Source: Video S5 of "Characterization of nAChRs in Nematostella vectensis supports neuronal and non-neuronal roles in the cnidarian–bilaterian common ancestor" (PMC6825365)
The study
The authors ask what acetylcholine receptors do in the sea anemone Nematostella vectensis, a cnidarian. They search its genome for receptors, map where the genes are expressed, and film live polyps while adding drugs that activate or block the receptors.

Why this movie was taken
It is part of the drug tests. Nicotine, an activator (agonist) of nicotinic receptors, is added at 10 mM to several live polyps lying in a concave depression slide. Polyps have tentacles around the oral end of a body column. It is a single low-magnification (1×) view with no fluorescent marker; animals look dark on a pale background. In the protocol, animals first rest, are filmed for about 1 min as a baseline, then receive the drug. The label "Nicotine +" marks nicotine addition; red and magenta arrows were added by the authors to point out individual animals. Stated rate 7 frames per second; no clock or scale bar seen. Age is not stated for this movie (probably 3 months).

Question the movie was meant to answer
Does adding nicotine change the shape or movement of the polyps, in which parts and when, and do all animals behave alike?

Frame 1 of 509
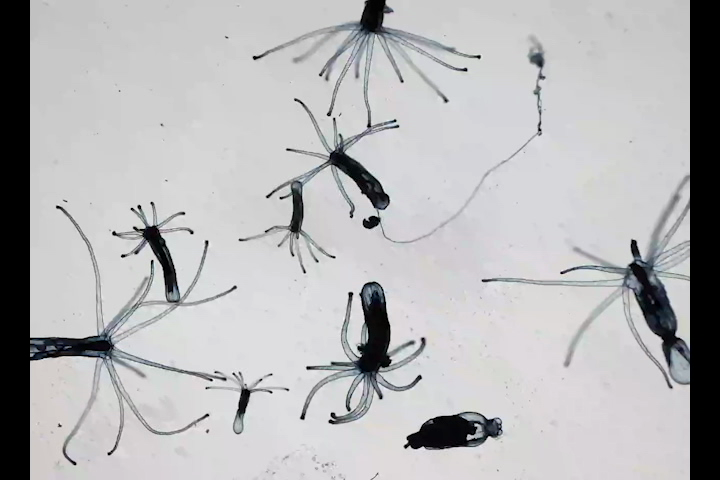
These are *Nematostella* polyps, each a two-layered tube with a mouth ringed by hollow tentacles. Their fluid-filled gut cavity, continuous with the tentacle lumens, acts as a hydrostatic skeleton. From other work, a layer of myocytes at the base of the tentacle epidermis shortens the tentacles, longitudinal epitheliomuscular cells along the mesenteries shorten the column, and gastrodermal ring muscle narrows it (PMC4088927). A diffuse nerve net coordinates them. Nicotinic receptors are ligand-gated ion channels that excite muscle or neurons in many bilaterians, and nicotine is known to act on stinging cells isolated from this species (PMC7250568). Bath nicotine bypasses natural transmitter release, so it asks whether such receptors can drive contraction here, and in which parts, though movement alone cannot separate muscle, neuron and stinging-cell targets.

No "Nicotine +" label is present yet, so this is probably baseline. Eight of the nine polyps in view are relaxed, with long, slender tentacles spread around the mouth, as in a feeding posture. The polyp at the right edge has a tight waist between a dark upper column and a clear, swollen aboral end, probably a peristaltic wave of circular muscle contraction, though one frame cannot show it travelling. The stout polyp near the bottom shows no extended tentacles. Its clear end, the aboral one by comparison with its neighbours, is pinched into a small wrinkled knob, and short stubs at the dark end are probably its mouth and withdrawn tentacles. It is already contracted, so it offers little room to reveal further tentacle shortening.

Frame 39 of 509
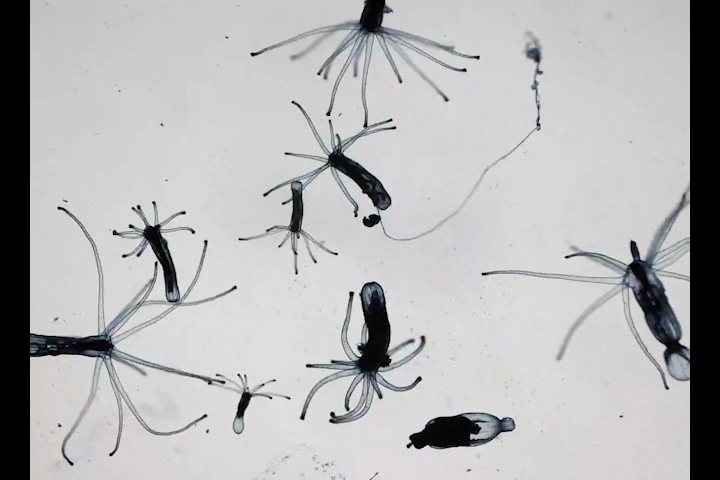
The polyps are moving slowly under their own control, with no drug label yet and no coordinated contraction. In the polyp at the right edge, the waist has shifted a short way toward the aboral end while the mouth stays in place, and the clear bulb beyond it has become shorter and rounder. This supports a peristaltic wave: circular muscle probably relaxes behind the constriction and contracts ahead of it, pushing gut fluid along.

The stout polyp lengthens by about a tenth at its clear aboral end, where the bumps smooth into one rounded knob, probably as fluid enters and inflates it. The stubs at its dark oral end do not move.

The other polyps keep their tentacles long, with only slight bending. So body-column motion occurs before any labelled drug, and only a faster or more widespread change would point to nicotine.

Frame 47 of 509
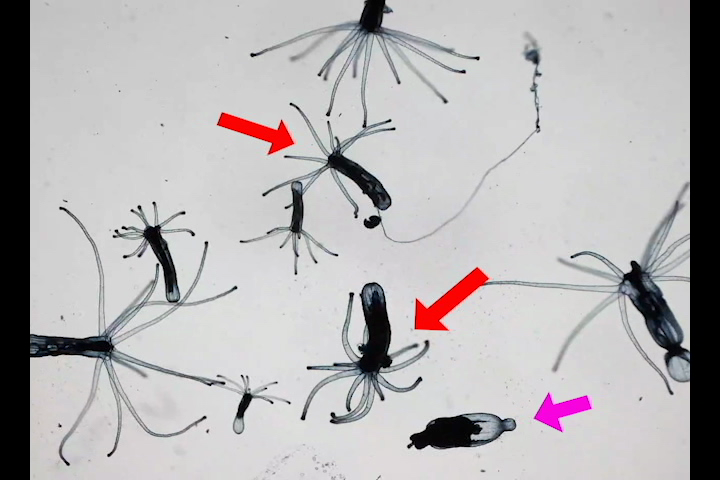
The polyps remain in their resting state, and no nicotine label has appeared. The polyp at the right edge lowers its oral end slightly, curls one tentacle more strongly, and its short dark oral projection becomes a stub. If that projection is a tentacle, it has either shortened or tilted toward the viewer. Its neighbouring tentacles stay long, so this is local, spontaneous activity, not crown-wide contraction. Its waist barely shifts relative to the body, so the proposed peristaltic wave is slow or paused.

All of this happens between one image and the next, because the film shows a new image only every seven or eight frames and repeats it in between. The real time between images is unknown, so the step says nothing about muscle speed.

The matching arrows mark two polyps with extended tentacles, and the different one marks the stout, already contracted animal. The authors probably chose these to compare tentacle and column responses from different starting states.

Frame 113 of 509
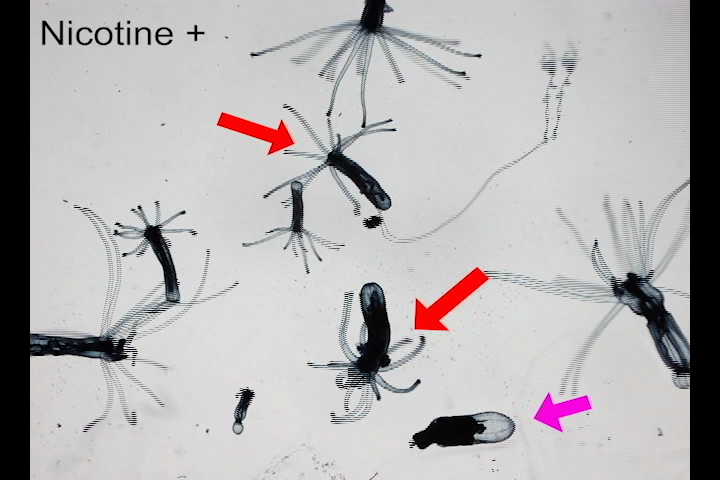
Tentacle withdrawal has begun, probably as nicotine reaches the nearest animals. Swirls of mixing liquid sweep past the left-edge, smallest and stout polyps before the label appears, so the drug arrived shortly before its label. In the very next image, several lower tentacles of the left-edge polyp are short and curled toward its mouth, and the right-edge polyp has lost one long lower tentacle while a short dark one has appeared at its mouth. One image later the smallest polyp, beside the first swirls, has drawn its whole crown into a dark tuft, and one tentacle of the lower polyp with a matching arrow has a short, dark, thickened end. Each change is complete in a single image step, after a dozen images in which tentacles only bent, so longitudinal tentacle muscle is probably contracting, excited directly or through the nerve net.

The upper arrowed polyp and the top-edge polyp keep long tentacles, perhaps because less drug has reached them. Flow also shifts loose debris, so swaying is partly passive and a touch response remains possible. The smallest polyp's column changes too: its waist tightens above the clear aboral bulb. The stout polyp's aboral knob merged into its bulb largely before the swirls appeared, so that was not a nicotine response.

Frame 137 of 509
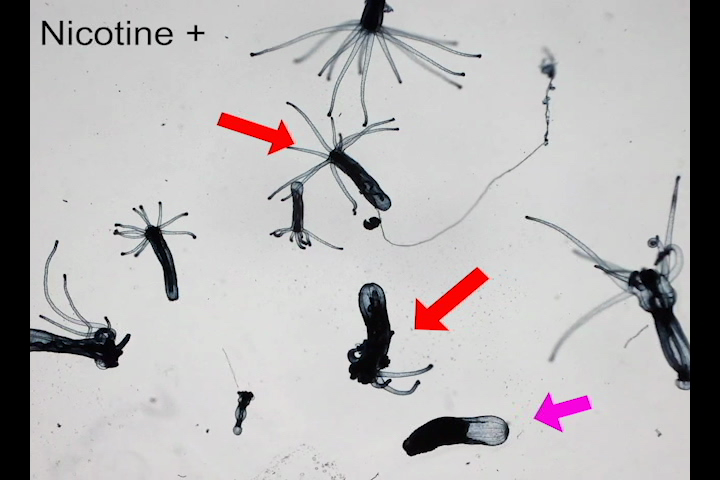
Tentacle contraction is spreading from animal to animal, and between tentacles within each crown. The lower of the two polyps with matching arrows pulls a whole bundle of tentacles against its mouth in one image step, then coils more until two long ones are left. Over the same images the left-edge polyp draws in its remaining lower tentacles one after another, then most of its upper ones. The right-edge polyp hooks and coils several tentacles, and the small central polyp curls most of its crown last. The top-edge, upper arrowed and small left polyps stay extended.

This staggered order fits nicotine arriving at different times, though sensitivity may also differ. Tentacles in one crown contract separately or in small groups, so each probably responds locally, through its own muscle or nearby neurons, rather than to one crown-wide command. Coiling suggests one side of the tentacle shortens more than the other.

Columns shorten little so far, but some change shape. The smallest polyp's clear aboral bulb shrinks, probably as ring muscle squeezes fluid out of it. The stout animal's oral stubs, unmoved in every earlier image, vanish in one image step into a blunt taper, and its column begins to narrow in front of the clear bulb. The swirls had just passed this animal, so it probably responds too, by tucking in its mouth and any remaining tentacles.

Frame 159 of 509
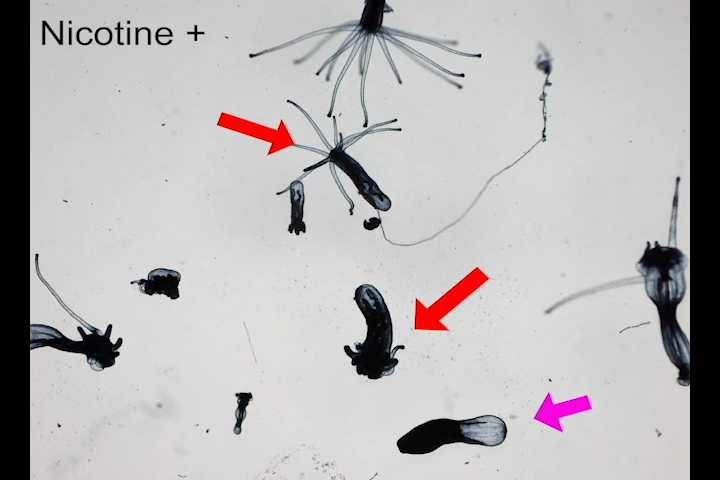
Nicotine now drives whole-column contraction as well as tentacle withdrawal. The small left polyp, extended until now, begins to narrow and bulge mid-column while its tentacles are still long, then in the next image has collapsed with its crown into a compact mass about half its former length. Longitudinal mesentery muscle probably contracts with the tentacle muscle, perhaps through a fast nerve-net signal. Because it widens little for such shortening, gut fluid probably escapes through the mouth, although tilting could exaggerate the loss of length.

The right-edge polyp's column responds differently: it swings upright and narrows below a swollen oral region, so ring muscle is probably contracting there, with little sign of shortening in the part that is in view. The small central polyp reduces its crown to stubs with little column shortening, the lower arrowed animal pulls in or curls most of its last tentacles and starts to bend its column, and the edge polyps keep only one or two long ones. The upper arrowed polyp now shortens and thickens one tentacle, so it was delayed rather than insensitive; the top-edge polyp remains extended. The stout animal keeps narrowing between its dark body and its clear bulb, probably by circular muscle.

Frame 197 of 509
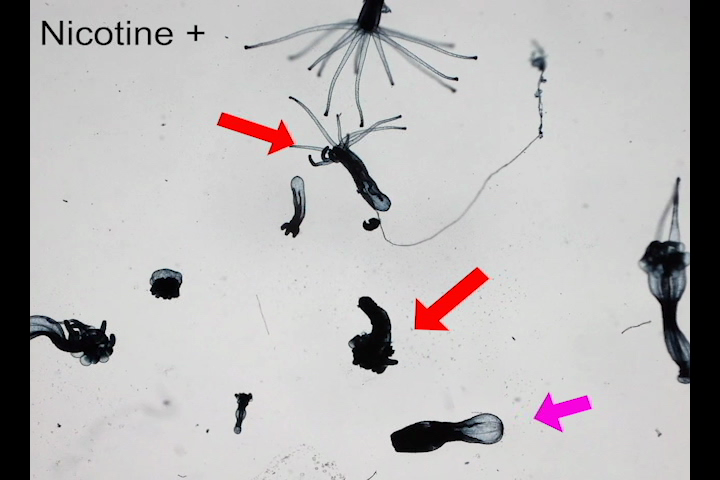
Nicotine's effect now reaches the column of the lower arrowed polyp. The animal shortens by about a fifth over these images, and its clear aboral end narrows and darkens in the last three. Longitudinal and circular muscles are probably contracting together, driving fluid out of that end of the gut. One last tentacle uncurls and projects again before pulling in just as the column begins to shrink, so most tentacles withdraw before the column contracts here, but the two overlap.

In the upper arrowed polyp, the long tentacles on the side facing the other responders shorten together in one image step, then curl at the mouth, while those on the far side stay long. This fits a drug front crossing the crown and exciting tentacles locally. The top-edge polyp beyond it is still extended. The left-edge and small left polyps draw in their last long tentacles, but the right-edge polyp swings one upward without clear shortening while its column goes on narrowing.

The small central polyp lengthens and bends, so its column is not collapsing. The stout animal's waist has narrowed by about a third since before the drug and stays at the same place along the body. That looks more like a held ring contraction than its travelling pre-drug movement, so a nicotine effect is likely, though not proven.

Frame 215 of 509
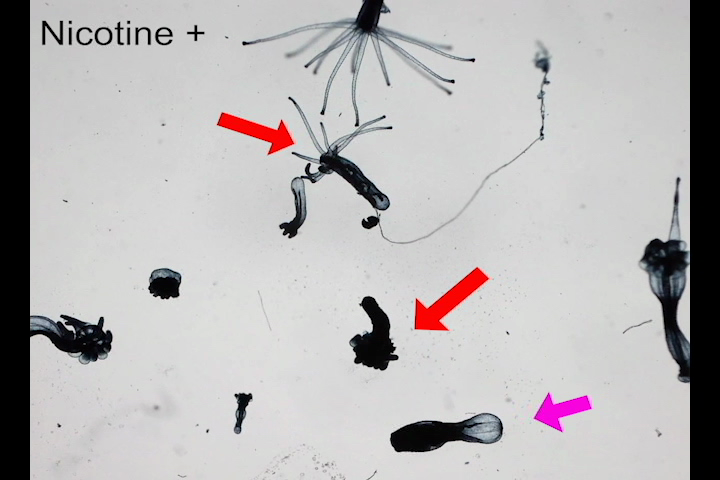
Nicotine's effect keeps advancing tentacle by tentacle across the crown of the upper arrowed polyp, now with its column moving too. The tentacle beside its already curled ones shortens and thickens across two images, as expected if longitudinal muscle squeezes a fixed volume of fluid. The column swings its mouth toward the curled side while its aboral end stays nearly in place. Its length hardly changes, so this is probably one-sided contraction of longitudinal muscle, or turning of the body, rather than the collapse seen in the small left polyp.

One of the curled tentacles partly uncurls and stretches out as a hook until it overlaps the small central polyp's aboral end. A contracted tentacle can therefore still lengthen again in nicotine, at least briefly. The small central animal shows no clear new contraction.

The lower arrowed and small left polyps stay compact with no tentacles re-extending, so contraction there is held rather than a brief twitch. The right-edge polyp now shows one long tentacle, the second having withdrawn or swung behind it. The top-edge polyp remains extended, and the stout animal hardly changes.

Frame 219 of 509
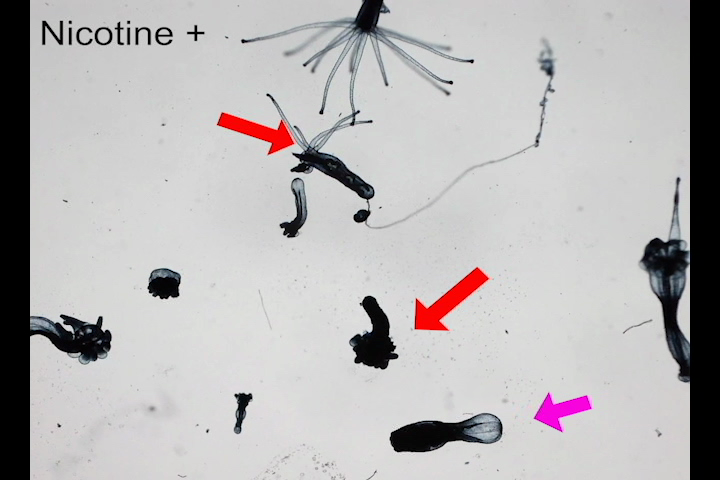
Nicotine's effect spreads to another tentacle of the upper arrowed polyp. The slender one beside its curled group is now a short, dark spike at the mouth, and the tentacle that had uncurled is drawn back in, both consistent with longitudinal muscle contraction, while those on the far side stay long. The clear aboral tip also narrows and darkens, probably as circular muscle squeezes fluid out of it, though rolling of the body could contribute. The column itself barely shortens.

The whole animal also shifts toward its oral end, taking its attached strand and dark clump with it, and no longer overlaps the small central polyp. That neighbour stays put, so a broad current is an unlikely cause; bending against the dish or a pull on the strand is possible. These changes all fall between two successive images an unknown time apart, so their speed and order cannot be judged.

The other responders remain contracted. The top-edge polyp stays extended, and the stout animal scarcely changes.

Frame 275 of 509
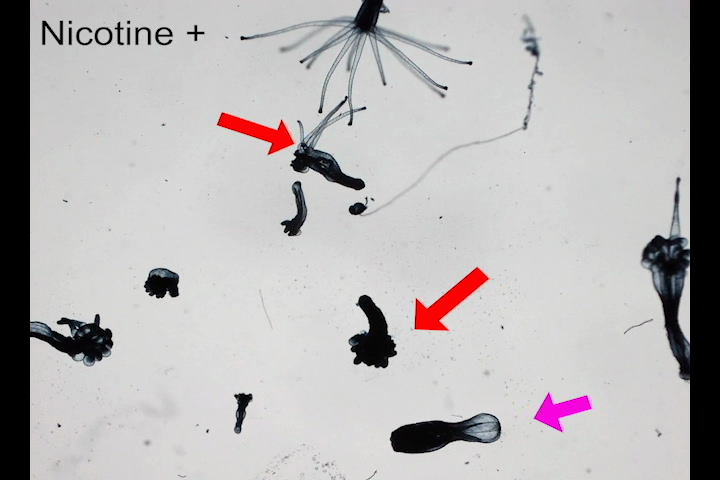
Nicotine's effect on the upper arrowed polyp now extends clearly to its column. Its clear aboral bulb becomes a dark, slender tail, mostly over the first two or three new images, and the middle of the column then grows wider and clearer. Circular muscle is probably closing the gut from the aboral end and pushing fluid toward the mouth; the animal shortens only by about a tenth. The trailing strand separates from this end early on, so it does not drive the later narrowing.

One tentacle of the curled group pokes out thinly for a couple of images and is drawn back. The long tentacle nearest the arrow holds until late, then is gone from that position in one image, where a small dark coil lies beside the mouth; a shorter tentacle next to the far-side group is probably the same one.

The small central polyp's aboral end also narrows and darkens, adding a mild column response after its tentacle withdrawal. The right-edge column stays narrow. The other responders stay contracted, with the small left polyp flattening slightly. The top-edge polyp still spreads its crown, perhaps because little drug has reached it, and the stout animal barely changes.

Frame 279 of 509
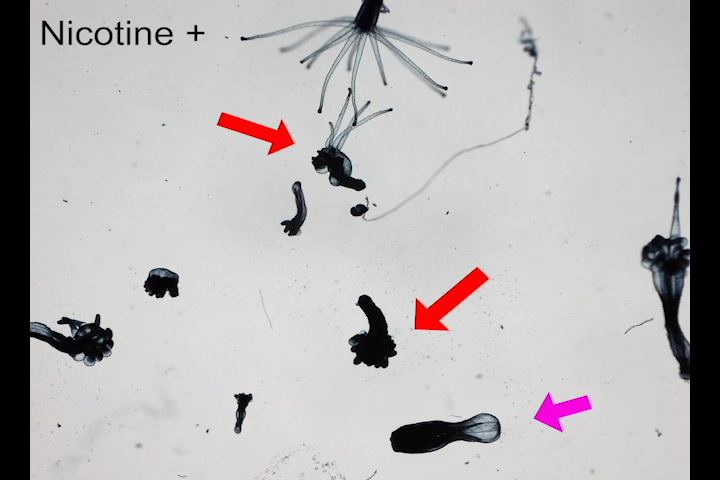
Nicotine's effect on the upper arrowed polyp now includes a sharp column contraction. The mouth end is pulled toward the stationary aboral end, shortening the animal by about a quarter, while its middle kinks and bulges into clear lobes on both sides. Longitudinal mesentery muscle is probably contracting against gut fluid trapped between the curled crown and the narrow, closed-off aboral tail, so the wall balloons where it is least constricted.

The change is complete from one image to the next, whereas the preceding aboral narrowing took several images, so it is the faster of the two, although its true duration is unknown.

The crown's remaining long tentacles keep nearly their full length and are carried along with the mouth. Column contraction therefore does not require complete tentacle withdrawal, and the two seem separately triggered. The other responders stay contracted, the top-edge polyp extended, and the stout animal unchanged.

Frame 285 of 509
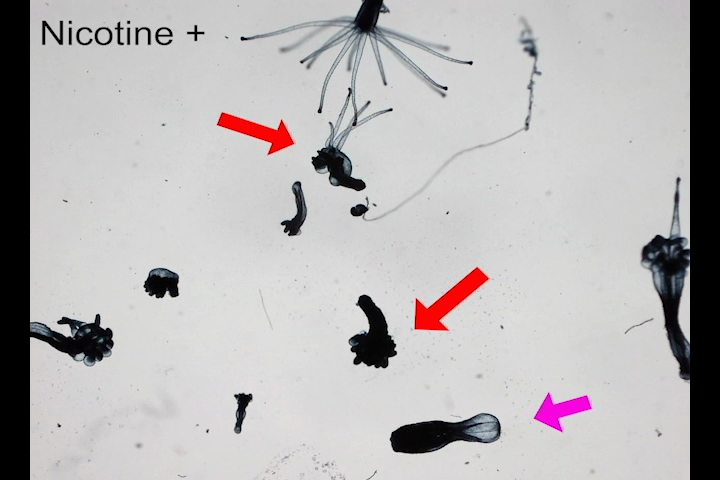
This interval carries no new information about the polyps, because the film repeats a single image throughout it. The upper arrowed polyp's shortened, kinked column, bulging clear lobes and extended remaining tentacles are therefore the same moment seen again, not a held posture.

Whether its longitudinal muscle is still shortening, holding or relaxing can only be judged from the next image. The same applies to the other responders, the spread crown of the top-edge polyp and the stout animal.

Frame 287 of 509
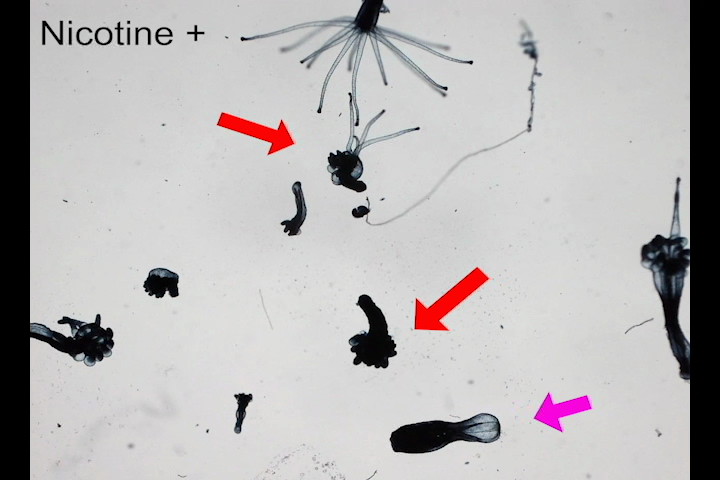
The upper arrowed polyp contracts its column further, so the earlier contraction had not reached its limit. Its curled crown moves closer to the aboral tip, which stays in place, and the kinked column folds into a more compact mass with clear, rounded bulges on both sides, shortening by roughly another sixth. Longitudinal mesentery muscle is probably shortening further around trapped gut fluid, although bending or tilting could account for part of the apparent loss of length.

The three longest remaining tentacles swing with the mouth but keep most of their length. One shorter tentacle beside them now bends into a loop near the mouth, probably an early local contraction. This again separates column contraction from full tentacle withdrawal.

This is simply the next image in the series, so the two shortening steps may be one continuous contraction sampled twice. The loose strand and nearby specks shift slightly too, as the water stirs. The other responders stay contracted, and the top-edge polyp stays extended.

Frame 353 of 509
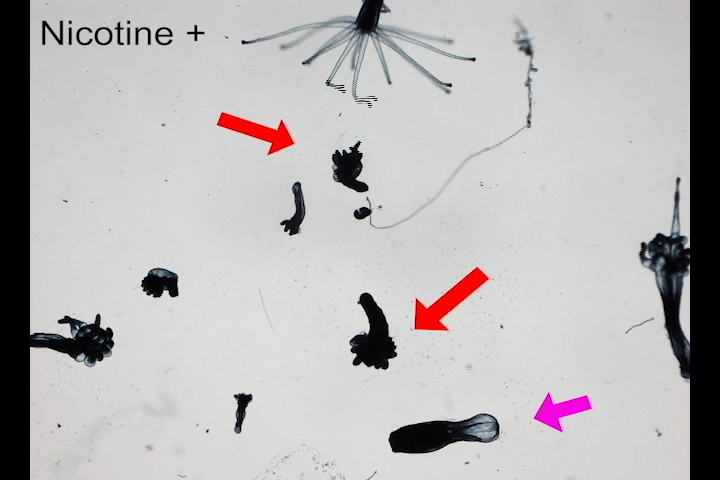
Nicotine's effect now completes tentacle withdrawal in the upper arrowed polyp and probably begins in the top-edge polyp. In the arrowed animal, two of the three long tentacles collapse to dark stubs within about two images. The third shortens and darkens alongside them, then pulls in over the next few images. Longitudinal tentacle muscle is probably contracting. The clear lobes of its column also shrink and darken, as if gut fluid is leaving or the crown is folding over them. Here the column contracted before the last tentacles, the reverse of most of the lower arrowed polyp's crown, so the order is not fixed.

In the top-edge polyp, the tip of one tentacle facing the responders bends, then hooks over several images, and its neighbour's tip bends sharply two images after that hook forms. The rest of its crown stays spread. This supports late drug arrival, though contact with its neighbour's tentacle could contribute. The other responders stay contracted, apart from a short, dark hooked tentacle that pokes out beside the right-edge polyp's mouth, and the stout animal barely changes.

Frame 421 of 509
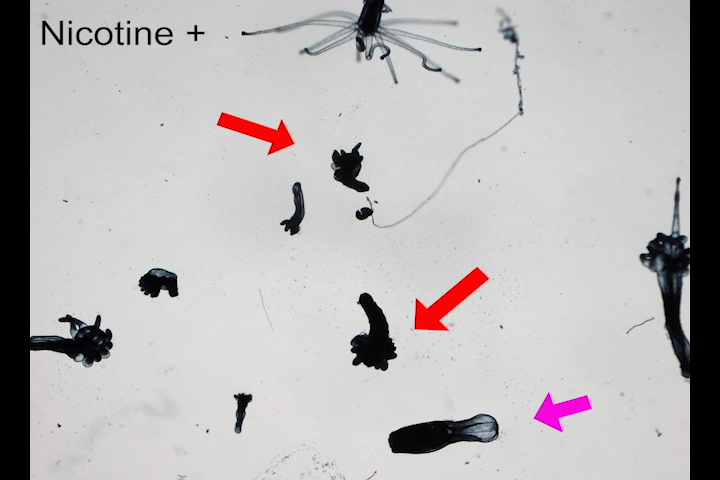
Nicotine's effect now develops clearly in the top-edge polyp, the last one that was still fully extended, so it was delayed rather than insensitive. Of its two tentacles already bending toward the responders, one shrinks to a dark stub at the mouth in a single image step. The other curls into a loop, holds it for about six images, then shortens into a small hook near the mouth. A third tentacle then hooks at its tip and bends along its length, and one on the opposite side curves at its tip.

A straight tentacle between the looped and newly bending ones stays long, so the response skips neighbours. That fits separate local control, with differing drug exposure or sensitivity, better than a smooth front. The neighbour's tentacles had already withdrawn, which weakens contact as the trigger. The same crown thus shows both one-step collapse and slow looping, so its tentacles differ in how fast they contract as well as when.

The other responders stay contracted without re-extending, though the right-edge polyp still keeps one long tentacle. The stout animal barely changes.

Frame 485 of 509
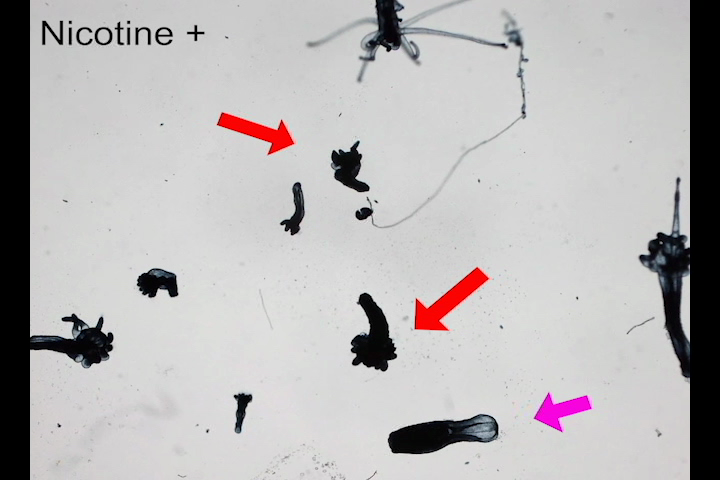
Nicotine's effect spreads through more of the top-edge polyp's crown, still one tentacle at a time. The mouth first shifts sideways, carrying the crown with it, probably by one-sided contraction of longitudinal column muscle or by the body turning. The longest tentacle, on the side the mouth moves away from, then disappears from its extended position in the next image, too large a change for the mouth's shift to explain. Over the following images, tentacles on both sides of the mouth bend into loops that draw closer to it, as expected if longitudinal muscle contracts unevenly around each tentacle.

A few tentacles remain long, so withdrawal is incomplete. Some are out of focus and probably tilt out of the plane, making their true length uncertain. One touches or overlaps the loose strand, so contact could contribute to later movements.

The earlier responders remain contracted, the right-edge polyp keeps its one long tentacle and its narrowed column, and the stout animal stays essentially unchanged. Contraction in the early responders is therefore sustained, with no visible recovery while the last animal is still responding.

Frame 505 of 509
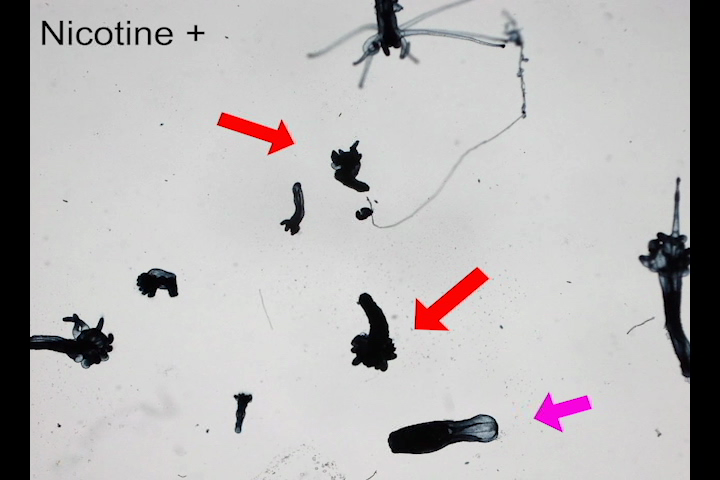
In the top-edge polyp, the crown is still moving under nicotine, but only slightly over these three new images. The loops beside the mouth change shape: on one side a tentacle opens into a wider loop with its tip pointing away from the mouth, and on the other the loop is replaced by a shorter, darker hook. The long tentacle reaching toward the loose strand and the out-of-focus ones keep their length. Individual tentacles are therefore probably still contracting unevenly, rather than the crown withdrawing together; partial relaxation or tilting could explain the wider loop.

The other responders hold their contracted crowns and columns, consistent with continued muscle activation while the drug remains, although slow recovery or muscle unable to relax would look the same. The right-edge polyp keeps its one long tentacle. The stout animal still holds the waist that formed after the drug arrived; because its tentacles were already withdrawn, it tells us about the column only.

